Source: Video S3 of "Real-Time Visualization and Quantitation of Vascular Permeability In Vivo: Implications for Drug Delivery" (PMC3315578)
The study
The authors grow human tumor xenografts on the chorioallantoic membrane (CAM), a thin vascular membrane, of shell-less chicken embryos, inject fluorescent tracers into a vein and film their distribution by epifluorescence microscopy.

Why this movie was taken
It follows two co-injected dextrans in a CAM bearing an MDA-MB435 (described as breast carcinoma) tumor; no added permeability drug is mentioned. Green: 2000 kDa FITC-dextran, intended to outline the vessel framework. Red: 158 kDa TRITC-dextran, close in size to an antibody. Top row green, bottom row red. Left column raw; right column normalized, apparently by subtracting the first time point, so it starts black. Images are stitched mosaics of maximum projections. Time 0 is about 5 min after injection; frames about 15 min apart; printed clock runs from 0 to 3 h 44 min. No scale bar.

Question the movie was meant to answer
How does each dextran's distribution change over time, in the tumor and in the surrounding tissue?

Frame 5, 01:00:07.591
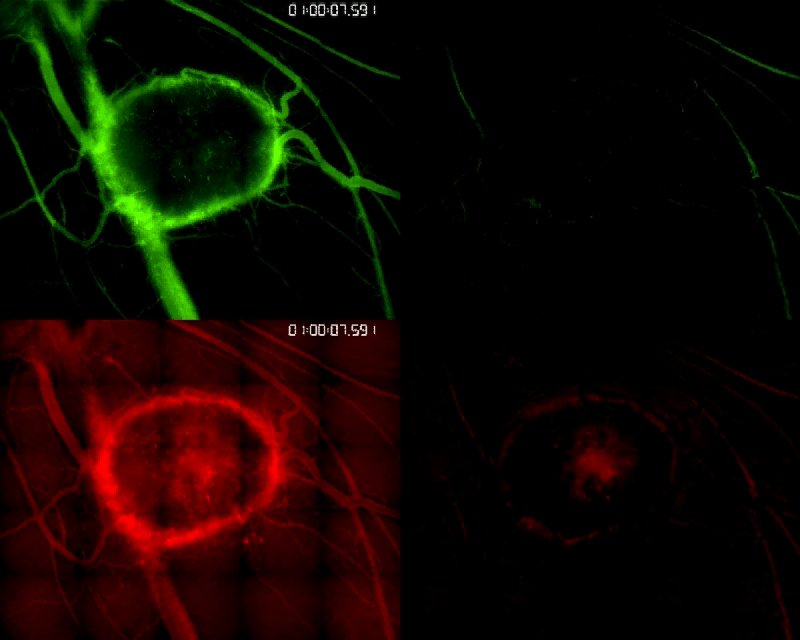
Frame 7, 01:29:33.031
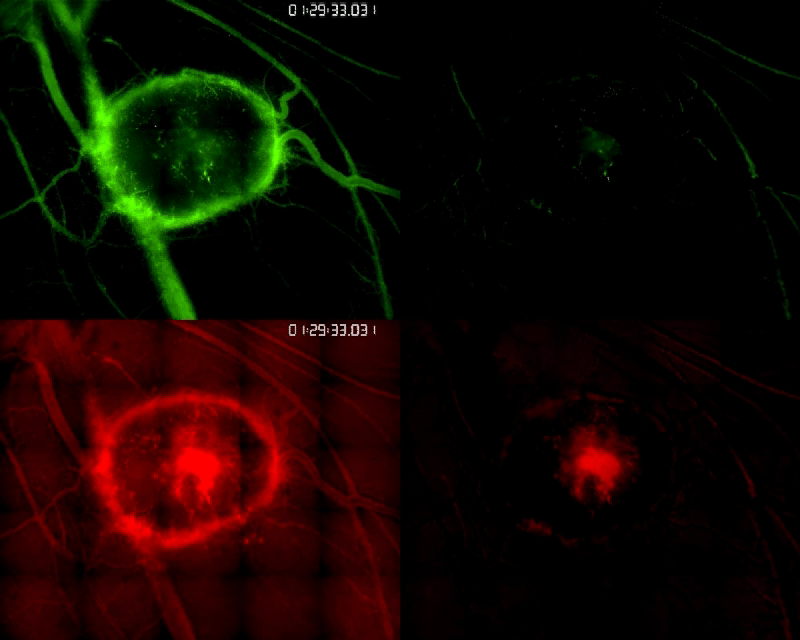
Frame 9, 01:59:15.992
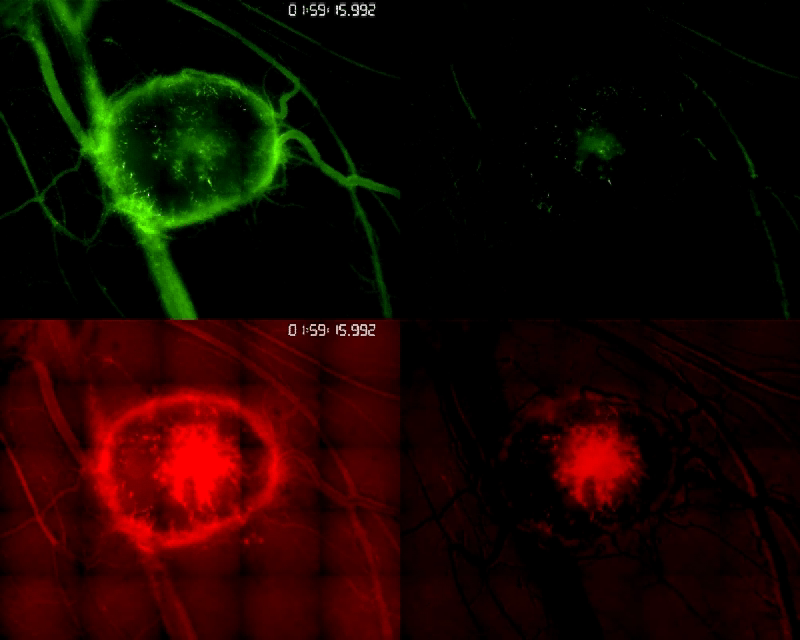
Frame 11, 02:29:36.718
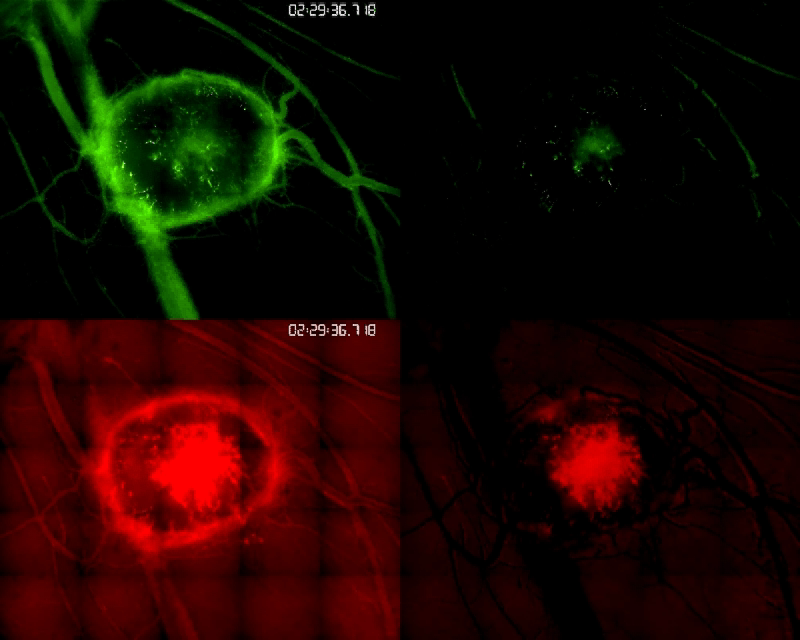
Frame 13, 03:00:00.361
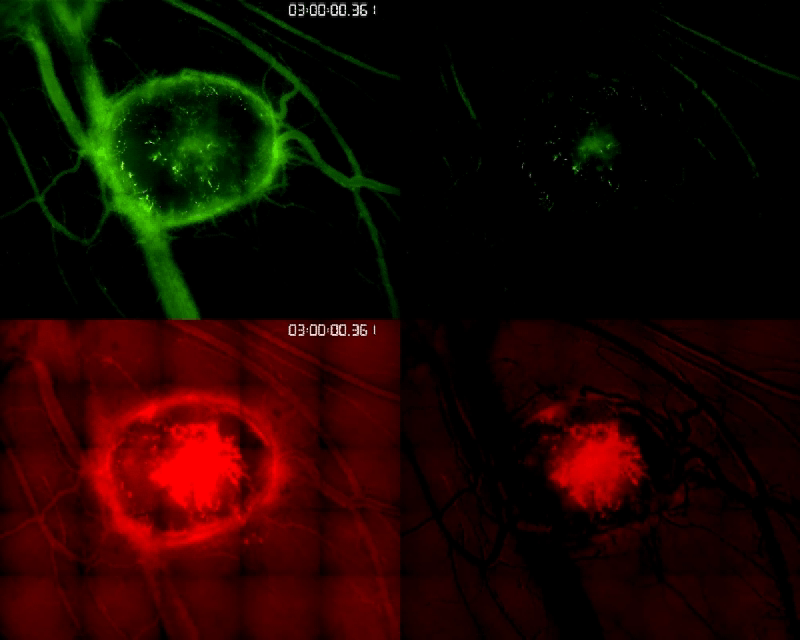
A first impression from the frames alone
The 2000 kDa dextran gains in the same central patch, but later than the 158 kDa dextran, and then declines while the 158 kDa pool holds. Frames: the 158 kDa patch is distinct by 0:45-1:00, while a matching 2000 kDa haze appears only from about 1:15, peaks near 2:45 and then slips back. Inference: a fixed pore population should pass both sizes from the start in different amounts. A delayed gain could mean that central openings enlarge during filming, for example by endothelial breakdown, microhemorrhage or injury from light or tracer. It could also mean slow arrival of plasma through sluggish vessels. A slow leak that crosses the detection threshold late, or spillover from the intense TRITC signal, could look the same. The later decline in step with the vessels argues weakly against simple spillover from a held 158 kDa pool, and suggests that part of the haze is blood or is bleaching.

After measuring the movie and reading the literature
Large dextran's late start is mostly clipping
In this one tumor the very large green tracer builds up in the same centre as the smaller red one, and in the pixels where both can be read it starts with the red rather than after it, so most of the apparent delay comes from a black cutoff and the red tracer's apparent "hold" from saturation.

What is missing comes first: no single-tracer control and no unclipped stacks exist here, and everything rests on one tumor. The cause of the central gain is untested.

The movie asks whether a very large dextran (2000 kDa) stays in tumor vessels while an antibody-sized one (158 kDa) leaks. The first reader saw the large tracer appear late in the same central patch, then fade while the small one held. As displayed that is right for green: the core rises from 13 at 1:00 to 39 at 1:15, peaks at 96 at 2:45 and ends at 71.

The biological reading of the lag is not supported. Just before the onset, 53-61% of core pixels are at the black floor, and the subtracted panels remove a further 33 green levels. Where both channels can be read, green gain follows red gain already at 0:45-1:00. Across the interior the slope is 0.36, then 0.44, 0.37 and 0.32. In the core it is 0.27, 0.35 and 0.25. Synthetic lags of 15 or 30 min would drive the core slope to about 0.1 or below, then negative; a doubling of the ratio would take the interior slope to 0.62.

Some measurements go the other way. Only about 30% of the core is readable before 1:00. There, green gains 5 levels in one interval and 25 in the next for similar red gains. Relative to a low-leak reference in the same tumor, the ratio dips to about 0.34 and rebounds to 0.55-0.70, having been 0.52-0.56 earlier. A region-wide brightness shift explains part of this. A short lag or modest opening therefore remains possible.

The contrast in the decline is unsafe. About 90% of red core pixels are saturated from frame 9, so "holds" cannot be read, and unsaturated pixels were still gaining red. Much of the green drop at frames 12-13 is shared with three of four vessel regions. Over frames 12-16, however, the core falls 25%, more than any vessel. Bleaching, clearance, focus and spread cannot be separated.

Green puncta outside the patch show FITC-specific signal, but spillover into the haze is not excluded. The one other tumor movie shows no late green gain. Figure 3A(ii) already pictures the central patch, though the averaged FITC traces are flat, and it labels what looks like the same tumor HEp3 while the video caption says MDA-MB435.

Conclusion: the staggered timing is most likely display clipping of two tracers entering together. Low interest.

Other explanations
1. Central openings enlarge during filming (breakdown, microhemorrhage, light injury), about 0.1. For: the frame 5-6 jump in core green. Against: the ratio relative to reference was about as high before (0.53-0.56) as after (0.48-0.52 at frames 6-7), and whole-interior slopes exclude a doubling. Hemorrhage untested, no red-cell label.
2. TRITC spillover as main source of the haze, about 0.15. The locked slope also fits this. Against: at equal red (220-240) green is 49 at frame 7 but 21 at frame 16, though falling vessel haze could do the same; 10 green puncta outside the patch reach 44 levels of local contrast against 28 or less in red, far above the haze ratio. Puncta show FITC-specific signal, not what the haze is. In Video S2 a red halo of 150 carries 32 green, exposures may differ.
3. Slow plasma arrival or hindered spread of the larger polymer, about 0.15 as a contributor. Lower ratios late and at the patch edge fit (0.11-0.21 in the slower class), but haze loss does the same.
4. Focus or brightness change at frame 6, likely a contributor (region-wide shift), cause unknown.
5. Steady GFP in the tumor cells (Methods): should not create a gain.
6. Stage motion: 0.6 px or less before frame 14; cannot make the onset.

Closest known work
Nearest: PMC3315578 (opened), the source: same experiment and, by eye, the same tumor; pictures the central gain, not its timing. Left as new: only that the displayed lag is largely clipping, a technical point.
PMC4368817 (opened at passages): 70 and 2000 kDa dextran after electroporation of mouse skin, fitted with a delayed, time-dependent wall coefficient; says larger dextran is delayed longer. Same idea of a size-dependent lag, but the wall was opened on purpose and there was no tumor.
PMC4625159 (opened at passages): CAM HEp3 and MDA-MB-435 tumors, 70 kDa FITC-dextran leak over 8 h, necrotic core in MDA-MB-435; no two-size comparison in the passages read.
PMC3615073 (opened at passages): models 10 kDa, 70 kDa and 2 MDa dextran in tumor; 2 MDa spreads far less evenly.
Eight searches gave no report of this lag in a CAM tumor; search matches titles and abstracts only.

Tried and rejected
Lag fit from -20 to +40 min: no positive lag preferred and implanted 15 and 30 min lags recovered, but absolute fit poor; support only.
Earlier statement that the slope "does not rise" narrowed: whole-interior estimate goes 0.36 to 0.44 with overlapping ranges, then falls; core rebound reported.
Core plus 5 px margin: slopes 0.26, 0.36, 0.39, 0.38, then 0.76 at frames 8-9. This runs against a steady fall; at 8-9 red is near saturation and mean green falls 4.8, so not trusted.
Slopes before frame 4 not used as main evidence (shared vessel haze).
Core-to-vessel decline: vessels disagree, so no clearance rate claimed.
Video S2 as spillover control: suggestive only.

